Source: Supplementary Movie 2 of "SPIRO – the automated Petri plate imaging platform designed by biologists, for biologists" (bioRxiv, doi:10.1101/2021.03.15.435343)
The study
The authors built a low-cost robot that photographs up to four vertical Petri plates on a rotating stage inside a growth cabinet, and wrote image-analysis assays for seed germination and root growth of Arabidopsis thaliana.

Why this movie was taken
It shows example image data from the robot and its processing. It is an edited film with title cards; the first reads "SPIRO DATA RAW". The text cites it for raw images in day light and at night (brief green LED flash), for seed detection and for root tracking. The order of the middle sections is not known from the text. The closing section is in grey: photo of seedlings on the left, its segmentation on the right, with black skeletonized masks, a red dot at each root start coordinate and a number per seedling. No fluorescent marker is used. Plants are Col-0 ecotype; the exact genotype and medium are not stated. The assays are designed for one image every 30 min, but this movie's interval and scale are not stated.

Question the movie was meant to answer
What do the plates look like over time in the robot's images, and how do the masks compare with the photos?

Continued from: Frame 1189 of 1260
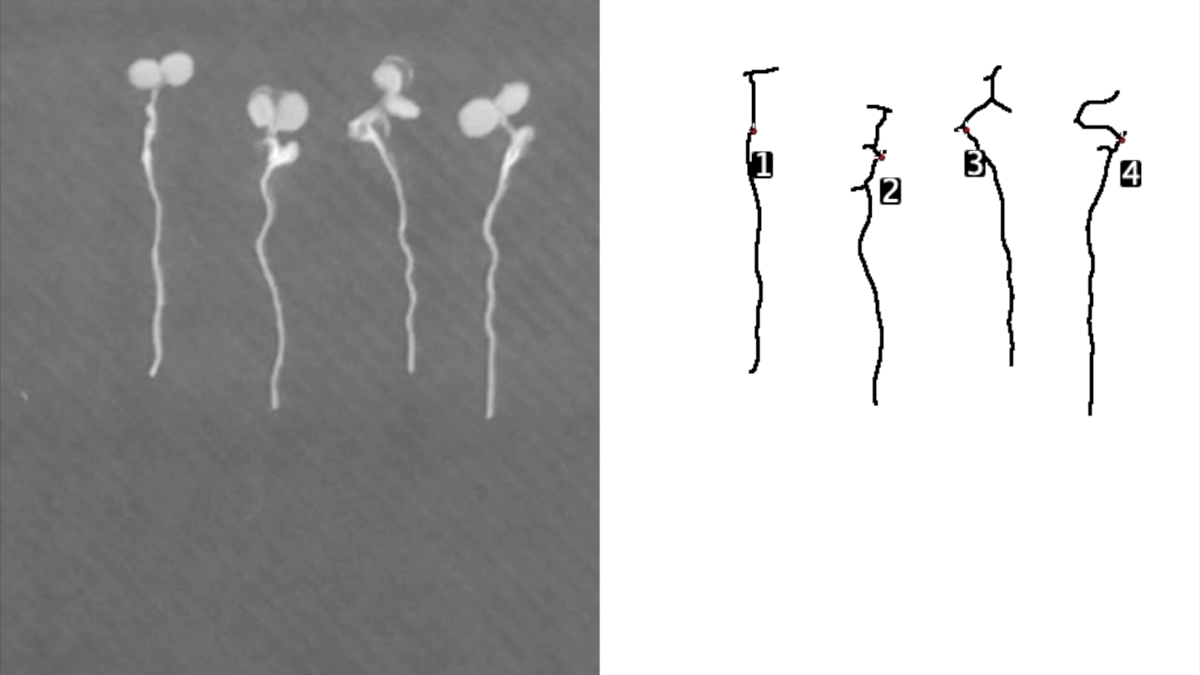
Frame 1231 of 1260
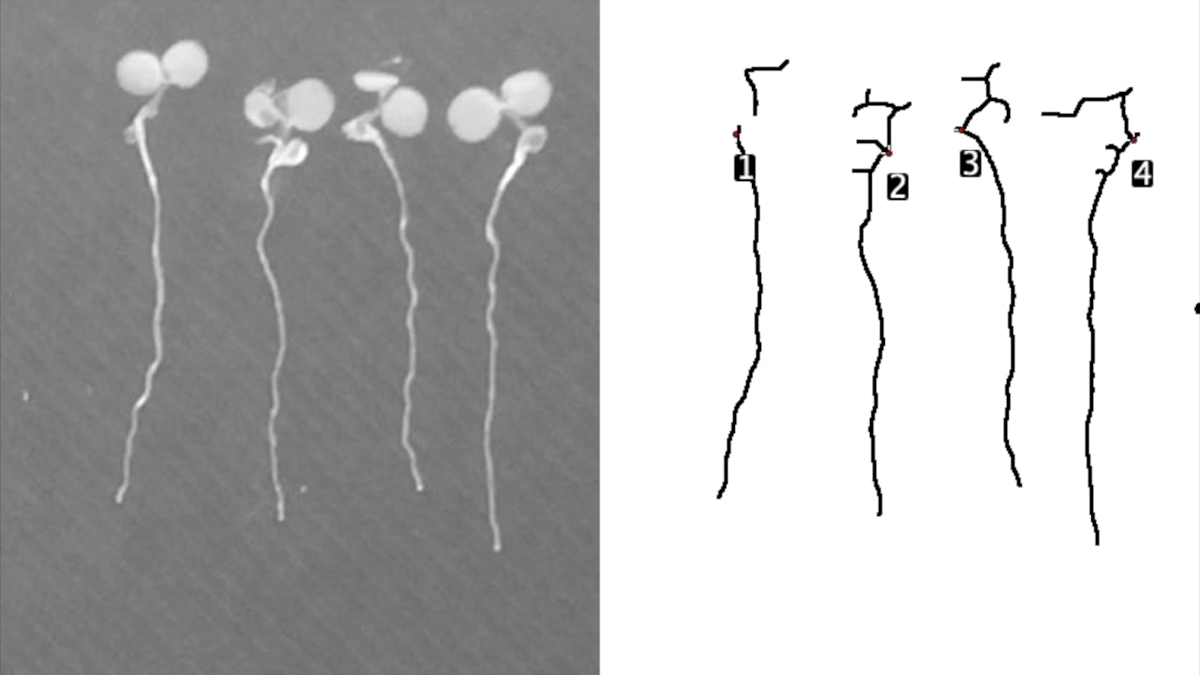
The four seedlings keep up root growth while their cotyledons expand. Each tip advances by a similar amount and every root lengthens by roughly half, so the third no longer gains faster than the others. Tips move throughout, including across dimmer photos that are probably night images, but about a fifth more slowly there than in the brighter ones. The meristems and elongation zones thus probably draw on stored as well as fresh sugar, and may run short after dark.

Older waves stay in place while new bends form at the tips. The first root veers sideways as it grows, probably through gravitropism interacting with contact on the agar. The blades grow visibly broader, probably mainly by cell expansion. No lateral roots or clear true leaves appear.

The midlines capture this tip growth, apart from a brief false hook on the first. Shoot outlines are less reliable: the third's cotyledon region closes into transient loops, the first's midline breaks above the root, and side branches flicker at the second and fourth junctions. The first start point shifts slightly onto an appendage, probably the shed coat, but all four otherwise stay nearly fixed, so measured lengthening mostly reflects real growth.

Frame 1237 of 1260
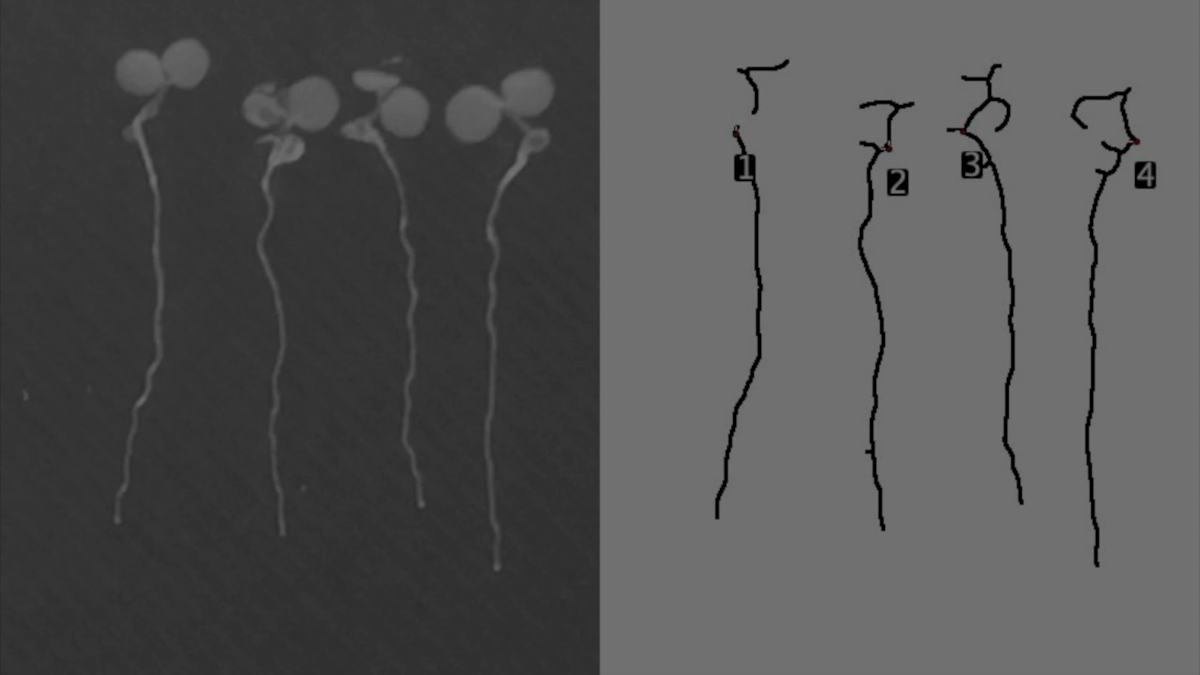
The seedlings keep lengthening at the root tips through the fade, which is an editing effect rather than nightfall. All four tips advance steadily by a similar small amount, roughly 4–6% of root length, while older waves and the agar specks hold their places. Expansion therefore remains confined to the elongation zones, with meristems probably still supplying new cells.

The first root, which had veered sideways, now adds tissue that runs almost straight down, and the newest parts of the third and fourth are also more vertical than the slanting segments behind them. This fits gravitropic correction by auxin-driven unequal elongation after each deflection, perhaps caused by contact with the agar. Cotyledons barely change.

The midlines follow the tips, but those of the second and third briefly fuse through their neighbouring shoots. Tiny spurs on the second root have no counterpart in the photo, so they are not lateral roots. Its start point also shifts slightly upward, which could exaggerate its growth over so short an interval.

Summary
Each Arabidopsis embryo probably builds turgor and loosens its cell walls until the weakened endosperm yields. The root then lengthens through its tip meristem and elongation zone, while statoliths and auxin steer it downward.

On the raw plate, seeds stayed compact from 6 to 32 h. The first clear radicle appeared by 38 to 39.5 h, and many had emerged by 48.5 h. Growth continued through the night, and by about 72 h the largest seedlings were 6–7 mm long with greening tops and probable collet hairs. Two upper-row seedlings whose roots already hung down swung aside near 56 h, then curved down again within hours. Cotyledons later opened and the longest roots reached about 1.5 cm, growing at roughly 0.2 mm per hour by day.

The four-plant section replays the first four seeds of the right-hand upper row. They germinated at about 38, 40, 45 and 48 h. Cotyledons were broad by 95 h, and roots and blades grew until 145 h. The last to germinate caught up with the first by 101 to 113 h, then fell slightly behind again. Older bends stayed fixed while tips advanced, placing growth near the tips. The detection sections, without clocks, very probably replay these plants. No lateral roots or clear true leaves appeared.

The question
The movie answers this partly. Day and flash images show germination, greening (in daylight) and root growth well (frames 28–550). Seed masks match intact seeds (frame 754) and capture emergence (754–946), but later fill hypocotyl loops and probable collet hairs. Root midlines are patchy just after emergence, because start points stay near the seed for hours, but later follow tips and waves closely (to 1237), with start points mostly near the root-hypocotyl junction. Shoots are less reliable: at frame 1237 the first seedling's midline is broken, and others carry side branches absent from the photo. Start points sometimes jump, which could alter length without growth. Accuracy remains untested, because no manual measurements or calculated lengths are shown and only four plants are compared.

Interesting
1. Roots slowed at night only once seedlings were established: at 73–79 h they kept daytime pace, but at 97–103 and 121–127 h they fell to about 0.14 mm per hour from about 0.2. Seed oil may carry the earlier night, leaving later growth limited by daily photosynthesis, or the cabinet may cool at night. I am fairly sure of the slowing in these four plants, not of its cause. Sugar in the medium, starchless *pgm* mutants and a constant temperature could separate these.

2. Fuzzy collars did not follow germination order: the fourth seedling's appeared before the second's, and the third's came about a day after emergence. Hair growth may depend on axis growth or contact with moist agar. I am fairly confident of the order, less so that these are collet hairs. Higher magnification and mutants lacking root hairs could test this.

3. Roots waved, and the first veered sideways before growing more vertically. Gravitropism may be correcting deflections from agar contact, but waving and skewing also occur in microgravity (PMC3533921), so touch or an internal rhythm may suffice. I am sure of the bends and unsure of the mechanism. Changing agar stiffness or plate tilt, and using *pgm* mutants with an auxin reporter, could separate touch from gravity.

